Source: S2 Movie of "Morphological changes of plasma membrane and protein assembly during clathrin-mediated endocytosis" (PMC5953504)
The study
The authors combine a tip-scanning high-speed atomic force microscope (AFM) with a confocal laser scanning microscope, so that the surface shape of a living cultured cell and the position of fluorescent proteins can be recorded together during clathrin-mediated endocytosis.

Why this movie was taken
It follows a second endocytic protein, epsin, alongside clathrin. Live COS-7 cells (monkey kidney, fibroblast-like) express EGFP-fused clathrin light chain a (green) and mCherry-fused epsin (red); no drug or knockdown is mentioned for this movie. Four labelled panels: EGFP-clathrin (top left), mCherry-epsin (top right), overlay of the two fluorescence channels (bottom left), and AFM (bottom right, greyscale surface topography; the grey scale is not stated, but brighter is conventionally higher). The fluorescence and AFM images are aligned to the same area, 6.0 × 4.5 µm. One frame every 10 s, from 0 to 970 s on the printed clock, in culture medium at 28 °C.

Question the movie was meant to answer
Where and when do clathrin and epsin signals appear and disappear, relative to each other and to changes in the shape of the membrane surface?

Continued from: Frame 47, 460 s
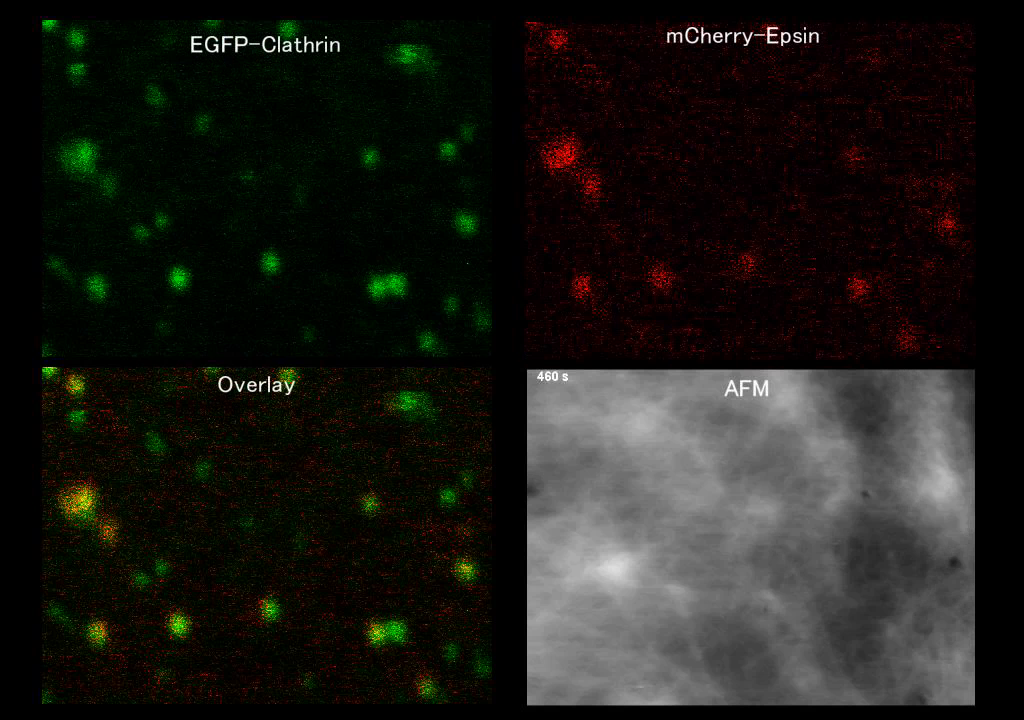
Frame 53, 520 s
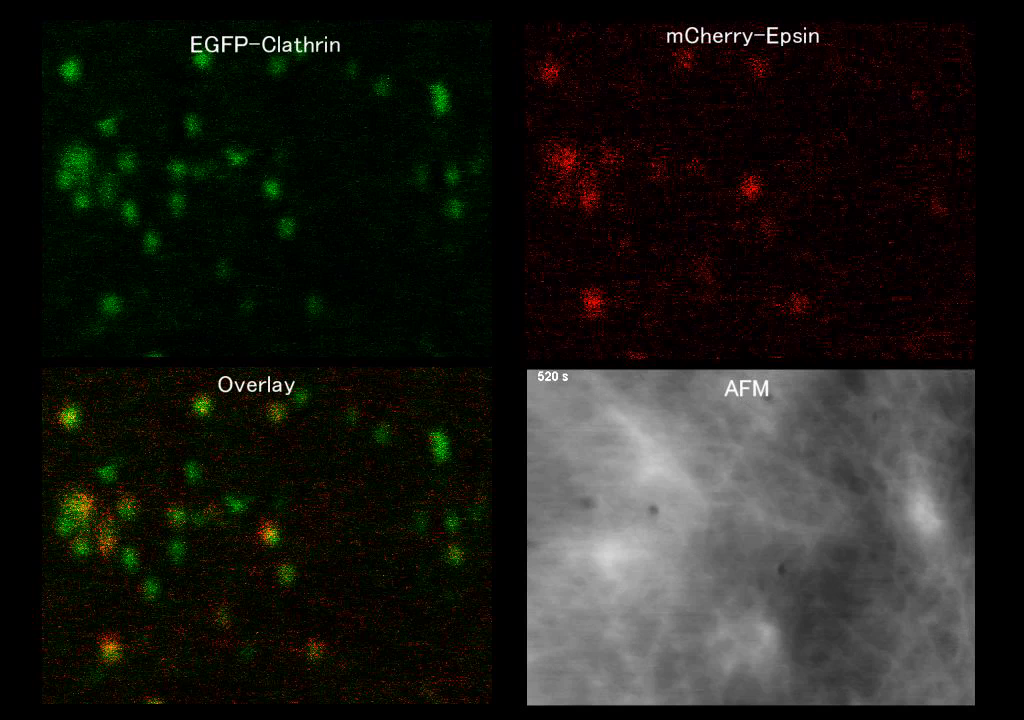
The cell disassembles its recently closed coats while building a dense new group on the left. Both coats near centre keep epsin at 470 s, lose it by 480 s and lose clathrin by 490 s, confirming that they had sealed but not yet uncoated. The upper-right pit closes by 470 s; its epsin fades by about 490 s and clathrin by 500 s.

The longer-lived right-margin pit departs from that order. Its epsin falls by about half at 480 s, while the pit is still wide open. The pit shrinks at 490 s and a small bump covers its place at 500 s, when epsin is weak but clathrin is at its brightest; clathrin is nearly gone by 510 s. So epsin can start leaving before the mouth closes, while clathrin stays until after closure.

Near centre, clathrin and epsin are present at 490 s before a pit appears faintly at 500 s and becomes distinct by 510–520 s. Its epsin-rich neighbour remains unopened. Left of centre, another coated pit deepens from a faint dimple at 480–490 s. The large left patch resolves into several spots, probably separate coats or a splitting cluster. The surface ridges also reorganise, probably through cortical remodelling.

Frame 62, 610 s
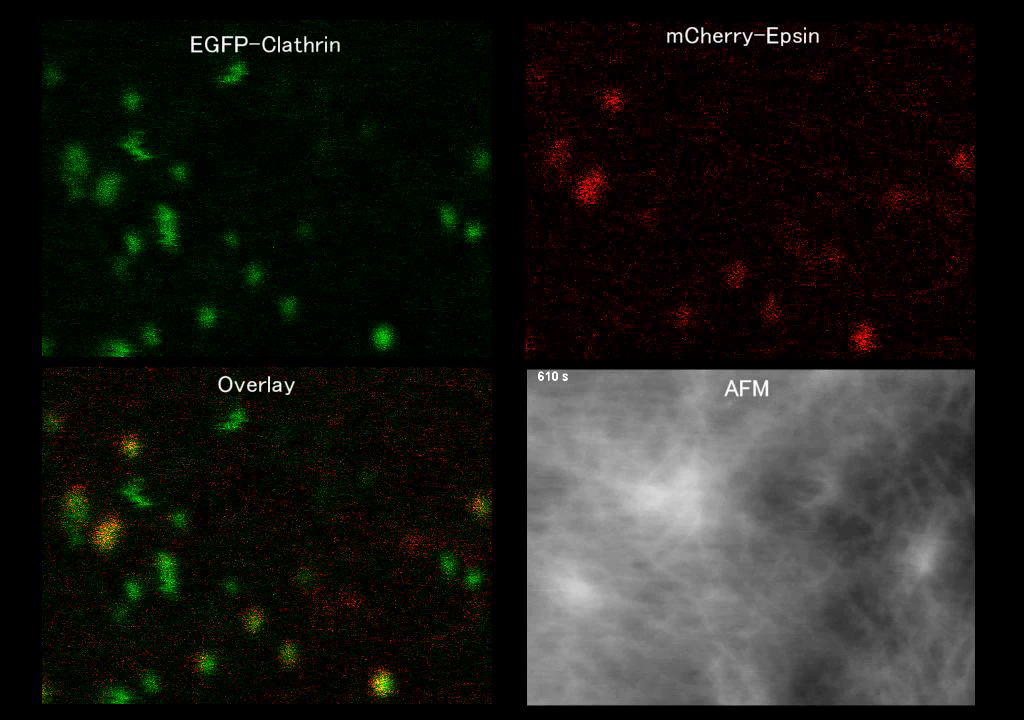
The cell clears its earlier coats and takes several preassembled ones through opening and closure. The three pits seen at 520 s are gone by 540 s. The near-central coat keeps clathrin with little epsin at that point, then loses it by 550 s.

At the upper right, two neighbouring coats containing both proteins open. The right-hand pit appears first, at 530 s, and both are distinct at 560 s. The left closes by 580 s, loses epsin by 590 s and clathrin by 600 s. The right closes by 590 s with epsin still present, loses epsin by 600 s while clathrin is bright, and is almost clear of clathrin at 610 s. The two repeat the same exit sequence one frame apart.

The lower central coat, already present before its pit appeared faintly at 530–540 s, seals around 590–600 s apart from a slight dimple and still holds both proteins at 610 s. The lower-right coat builds from 550 s, opens by 580 s and seals by 610 s with both proteins strong, while its neighbour disappears without a resolved pit.

New epsin-rich coats gain clathrin near centre. Streaked, epsin-poor clathrin on the left is probably mobile internal structures caught mid-scan.

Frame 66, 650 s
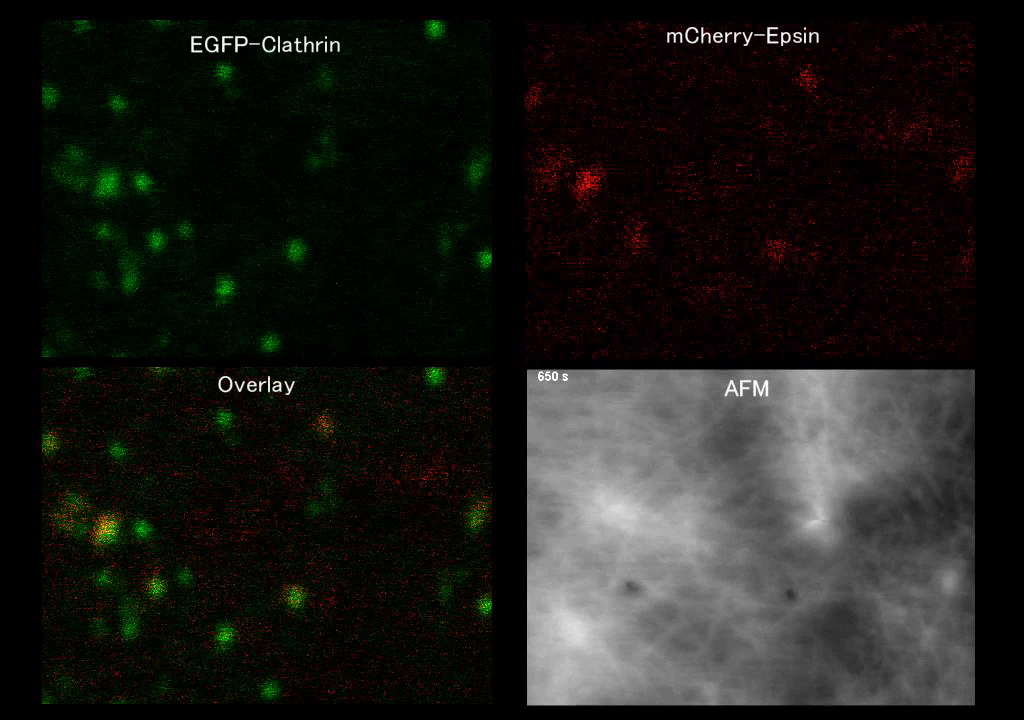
The cell clears one closed coat and opens two new pits from preassembled coats. The lower-right coat, sealed by 610 s with both proteins strong, has less epsin by 620 s while clathrin stays bright, and both are gone by 630 s, so uncoating followed closure quickly.

The pit left of centre starts as a faint dimple at 610–620 s, is distinct at 630 s and broad by 640–650 s. The pit right of centre is later, faint at 630–640 s and clear at 650 s. The right-hand site already held weak clathrin at 610 s, and clathrin and epsin increase as its pit opens, so coat growth again continues during opening.

Two lower-central coats and one at the upper left lose epsin by 650 s but keep clathrin, all without a pit resolved in this interval. This could be closure through an unresolved mouth or abortive disassembly.

A raised ridge advances into the upper centre from 630 s, probably driven by cytoskeleton or an organelle beneath. An epsin-rich, clathrin-poor spot within it by 650 s may be an early coat.

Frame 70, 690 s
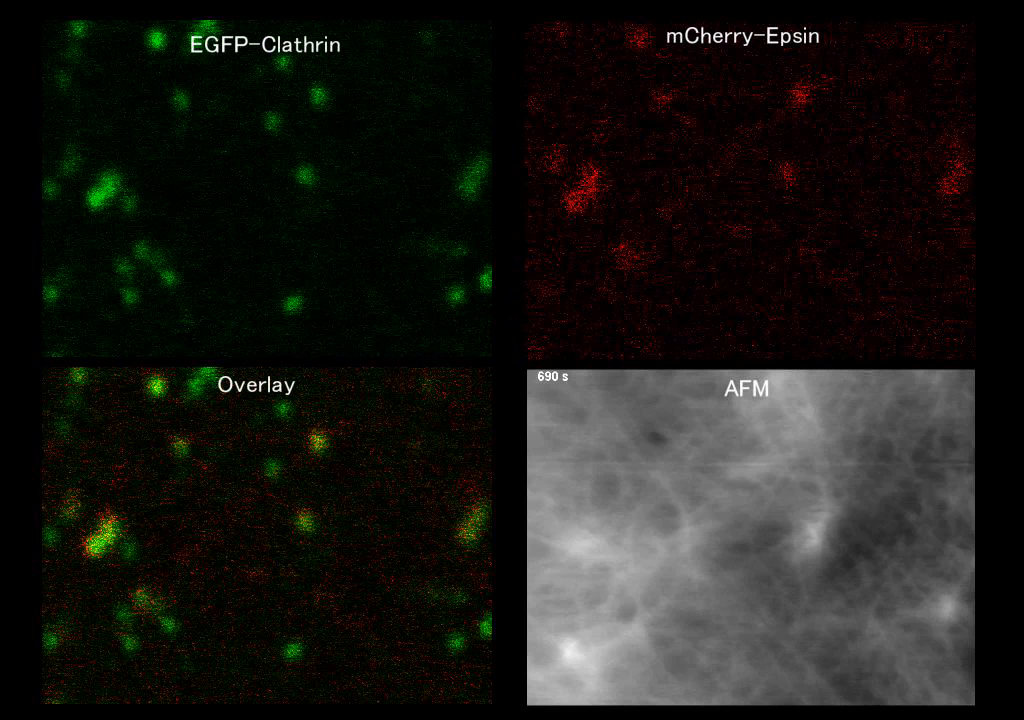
The cell seals both open pits and starts two more. The left-of-centre pit closes by 660 s and the right-of-centre pit by 670 s, with both proteins still at each site. The right-hand coat's epsin fades at 680 s and is lost by 690 s while clathrin stays bright. At 690 s a clathrin spot lies about 0.4 µm from that site, possibly a sealed vesicle moving off, though replacement by another coat is not excluded. The two lower-central coats that had already lost epsin lose clathrin by 660 s, so rapid disassembly followed.

At the upper left, epsin with weaker clathrin at 670 s precedes a pit that is faint at 680 s and distinct at 690 s. In the lower-left cluster another opening appears at 690 s as epsin gathers there. The epsin-rich spot on the ridge gains clathrin, supporting its reading as an early coat, and epsin joins clathrin near the ridge's tip; neither has visibly opened, although the raised membrane could hide a mouth.

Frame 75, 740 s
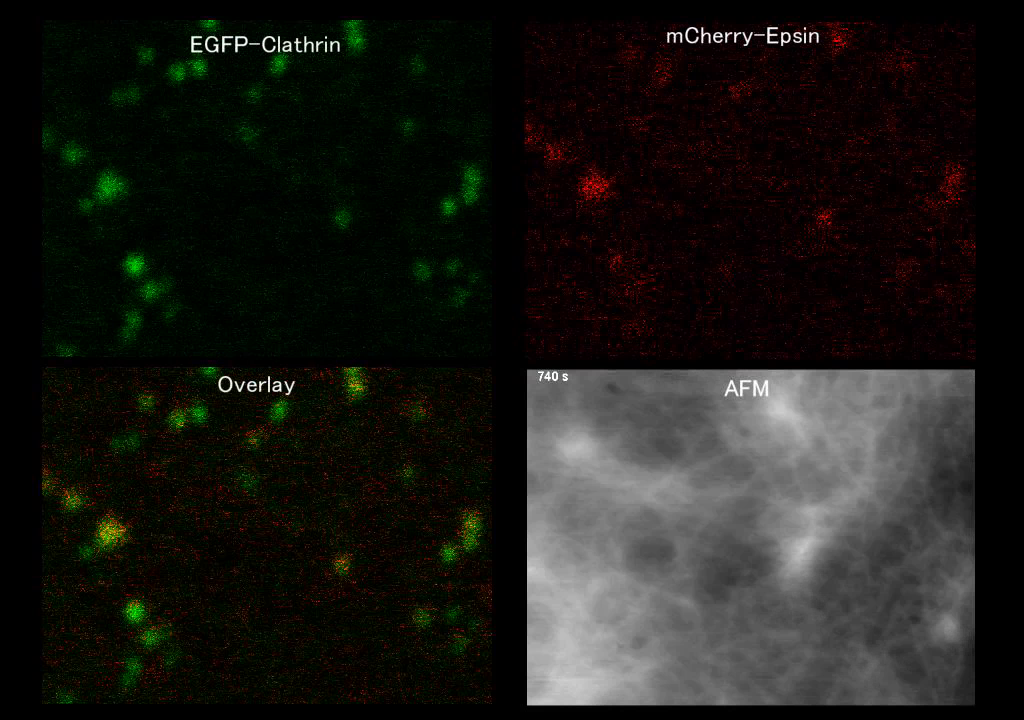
The cell carries the upper-left pit through a full closing sequence. The opening is sharpest at 700 to 710 s as clathrin and epsin strengthen, and it is gone by 720 s. Epsin then falls to a trace by 730 s while clathrin is still bright, and clathrin clears by 740 s, so uncoating here takes about 20 s after closure. The clathrin spot that shifted earlier vanishes by 700 s, which fits a released vesicle losing its coat.

The coats on the ridge and near its tip also lose epsin before clathrin, without visible pits. By 740 s an epsin-rich coat appears about 0.7 µm from the tip coat's last bright position.

In the lower-left cluster, the pit that began opening at 690 s stays clear from 700 to 730 s, while epsin and clathrin strengthen in the brightest coat. It is almost sealed at 740 s, just as that coat's epsin drops and its clathrin stays bright. Several coats crowd there, so its owner is uncertain. Another tiny pit opens at the upper left near a weak coat.

The broader hollow left of centre has no matching coat and probably reflects slack between cortical ridges, which are themselves reorganising.

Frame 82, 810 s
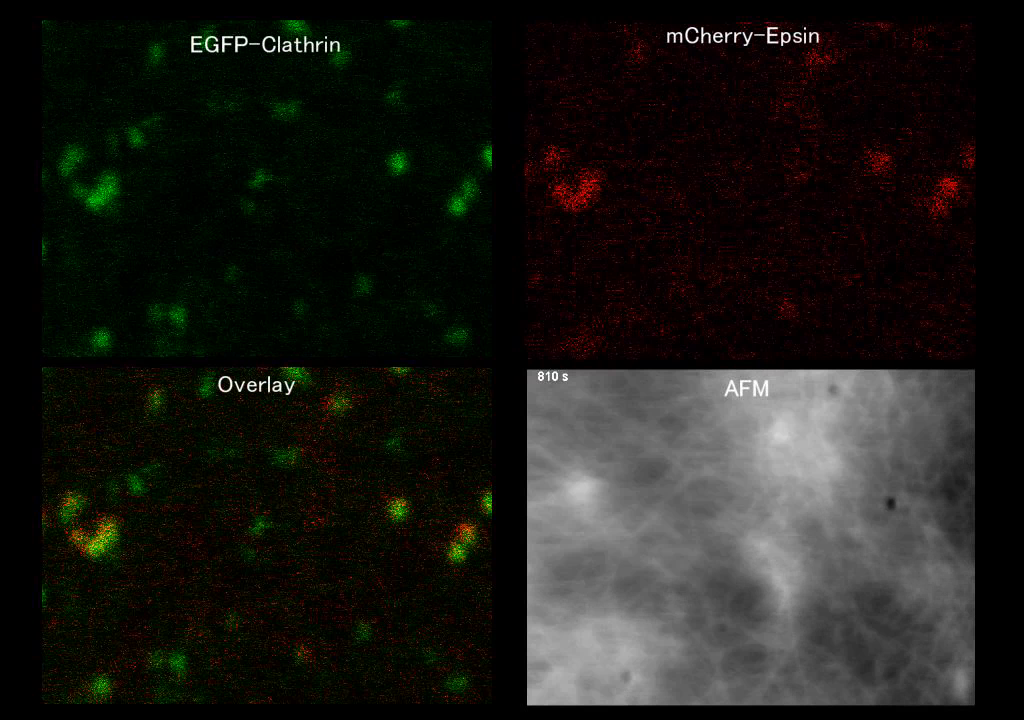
The cell runs several coats through complete cycles, one visible step every 10–20 s. The lower-right coat opens as a small mouth at 740–750 s, is clearly open at 760–770 s and is sealed by 780 s with both proteins strong; epsin then fades, and clathrin is largely gone by 810 s. The upper-right coat clears faster after closure: its pit is open from 760 to 780 s and sealed at 790 s, epsin weakens at 800 s over bright clathrin, and both are almost gone by 810 s. An upper-central coat already holding both proteins opens by 750 s and closes by 780 s.

The coat near the ridge tip loses epsin by 780 s while clathrin stays bright, then nearly vanishes by 790 s, without a visible pit; raised membrane may hide its mouth.

At the right, a site with weak clathrin at 740 s already has a small pit by 760 s. It stays small until 780 s, then enlarges from 790 s and is sharpest at 810 s as epsin and clathrin strengthen, so this mouth is open for about 50 s while the coat grows. Another coated pit opens near the upper margin.

The large left coat spreads into an arc, keeping both proteins without a clear pit, so it is probably a cluster of separately maturing coats.

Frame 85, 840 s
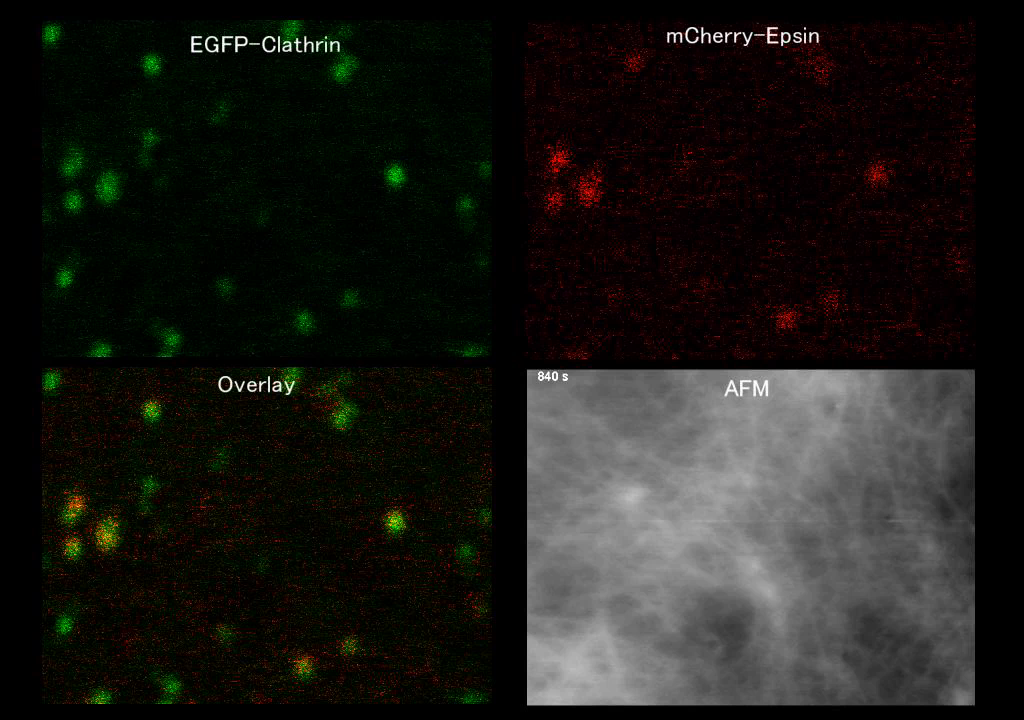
The cell closes its sharp right-hand pit while another set of coats disassembles. That pit shrinks by 820 s, is only a trace at 830 s and is lost by 840 s. Clathrin and epsin both remain strong there, as expected for a newly sealed coat that has not begun uncoating. The pit near the upper margin also nearly closes by 830 s, with a faint dimple at 840 s; its clathrin has strengthened and some epsin remains, so sealing may be incomplete.

Along the right margin, epsin fades by 830 s while clathrin stays bright, then clathrin weakens by 840 s. No pit is resolved, but the exit order holds.

The left arc separates into three spots that keep both proteins, supporting the reading of several neighbouring coats. At lower centre, epsin and clathrin strengthen together without a visible opening, probably a coat still assembling.

The broad ridges flatten and shift, probably as the cortical cytoskeleton reorganises.

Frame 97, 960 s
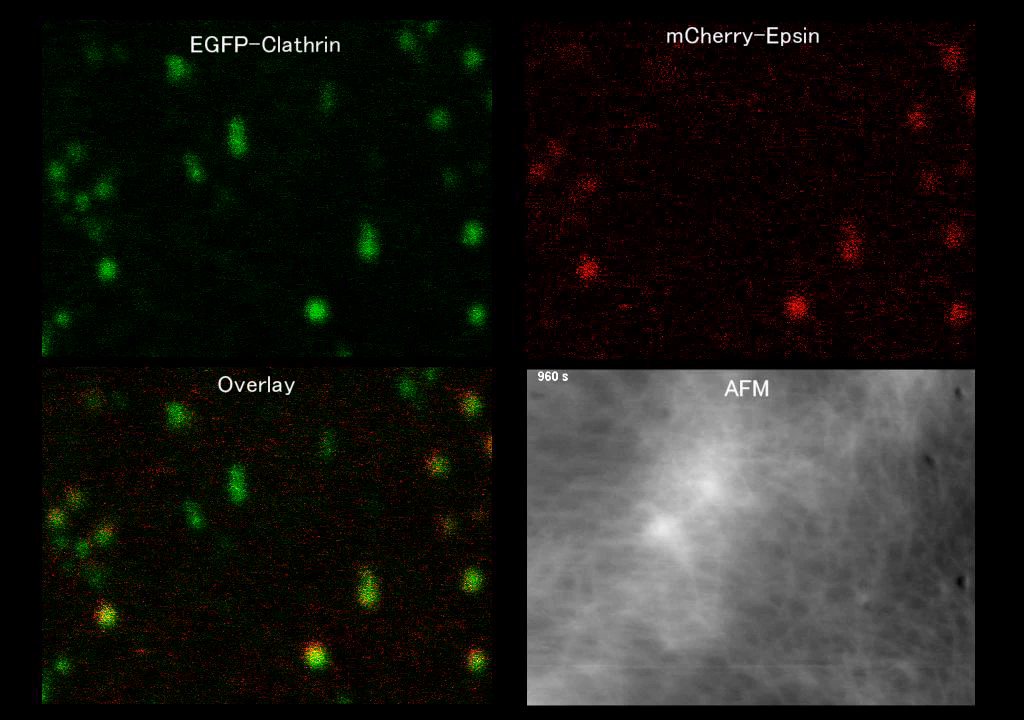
The cell is clearing its sealed coats while opening a new set toward the right margin. The right-hand coat closed by 840 s keeps both proteins at 860 s, then loses epsin abruptly by 870 s while clathrin is still bright; its clathrin falls to about a third by 900 s, as a new coat builds close beside it. That new coat opens by 920 s, is distinct at 940 s and nearly sealed at 960 s, with both proteins still strong.

At lower centre, a coat holding both proteins opens at 870 s, is a deep pit at 890 s and seals by 900 s with clathrin at its peak. Epsin is gone by 910 s and clathrin by 920 s. At the upper right, a pit open at 900–920 s is gone by 940 s, as epsin weakens over bright clathrin; by 960 s only faint clathrin remains. Three pits near the right margin are open at 960 s, each over clathrin and epsin.

The left cluster breaks into smaller, weaker spots, supporting separately maturing coats.

Two raised peaks approach from about 2.0 µm apart at 930 s to 0.8 µm at 960 s, probably driven by structures moving beneath the membrane. Epsin-poor clathrin lies 0.2–0.3 µm from both at 950–960 s, so a clathrin-bearing organelle, perhaps an endosome, is possible, though cytoskeletal rearrangement is not excluded.

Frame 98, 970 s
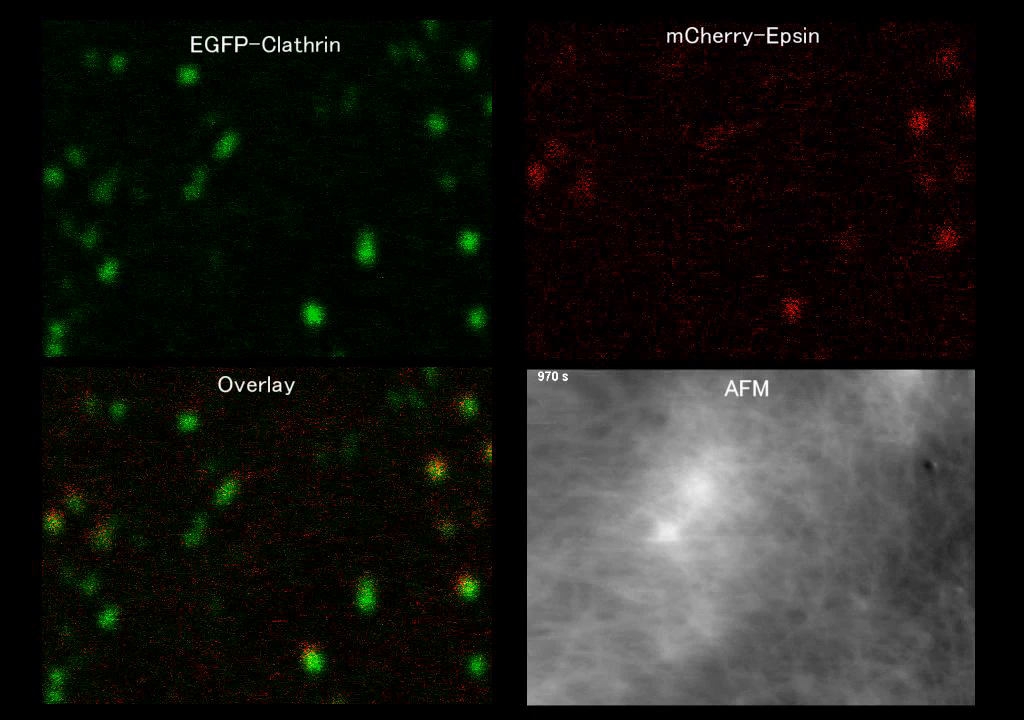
The cell closes two of its three right-margin pits while several older coats start to disassemble. The upper and lower pits vanish within 10 s; clathrin stays bright at both, and epsin stays strong at the lower, where a tiny bump remains, but weakens at the upper. The middle pit stays open as its epsin strengthens, so neighbouring coats keep separate timing to the end.

The elongated right-of-centre coat, whose pit had just sealed at 960 s, drops to a trace of epsin while its clathrin is at its brightest, the usual order of closure then epsin loss. Epsin also disappears almost completely from the lower-left and lower-right coats while clathrin remains bright, but no opening or closure was resolved at those two. The movie ends before clathrin loss can be checked in any of the three.

The two raised peaks move slightly closer, to about 0.7 µm. The epsin-poor clathrin beside the upper one shifts 0.1–0.15 µm in the same direction, but the spot beside the lower one does not follow its peak. This gives modest support for a clathrin-bearing organelle, perhaps an endosome, beneath the upper peak.

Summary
This COS-7 cell takes in membrane through many small coats, each running its own cycle. Clathrin and epsin usually gather before the AFM resolves an opening. Beside the mound, both were present by 180 s, and a pit followed near 200 s. Coats keep growing while pits are open: across 29 followed pits, typically resolved for about 50 s, clathrin was near half of its peak at opening and near its maximum at closure. Epsin usually left next and clathrin last, as at the upper left: pit open at 700–710 s, gone by 720 s, epsin a trace by 730 s, clathrin cleared by 740 s. This fits scission and uncoating, although neither is directly visible. Neighbours stayed out of step throughout: at 970 s, one right-margin pit was open while two had just closed. Some coats cycled without a resolved pit. Meanwhile broad ridges and mounds shifted repeatedly, probably as the cortex and underlying organelles rearranged.

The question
Partly answered. The usual order of disappearance is closure, epsin loss, then clathrin loss, repeated at 340–370, 580–610, 720–740 and 840–900 s. In the median coat, epsin had halved 10 s after the first frame without a pit, while clathrin was still near its peak; at 20 s epsin was nearly gone and clathrin was down to about a third. The order is not absolute. Epsin dropped while a mouth was still resolved at 220–230 s and at 480 s, and elsewhere it lasted up to about 40 s after closure. Weaker mCherry signal and mild bleaching could exaggerate early epsin loss, but abrupt drops over bright clathrin make that an unlikely full explanation.

The order of appearance is less certain. Both proteins usually precede the pit, and epsin sometimes looks stronger first (340, 670 s). On average its relative level was only slightly ahead of clathrin's before opening, too small a lead given the noise, crowding and 10 s sampling.

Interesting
Small bumps capped some closing pits (180–190, 250, 370 and 500 s). Actin-driven folds may help seal the mouth: in other COS-7 recordings about 70% of pits close under a one-sided bulge, and this asymmetric closing needs CIP4 (PMC10393992). No actin marker is shown here, so the mechanism remains a guess for these pits. Compare epsin timing in capped and uncapped closures with and without CIP4 or Arp2/3 activity.

Epsin loss ranged from before closure to about 40 s after it. Mouth closure and scission may be separate steps, with epsin leaving when PI(4,5)P2 falls. I am confident of the variation, less so of the cause. Add dynamin-2, auxilin or a PI(4,5)P2 sensor, image faster, and use a pH pulse assay to time scission.

Two raised peaks approached from about 2.0 to 0.7 µm apart between 930 and 970 s, with epsin-poor clathrin 0.2–0.3 µm from both at 950–960 s. Clathrin-bearing endosomes may be pushing up the membrane, but only the upper spot moved with its peak, so coincidence remains possible. Label EEA1 or Rab5, image deeper optical sections, and test whether nocodazole stops the movement.

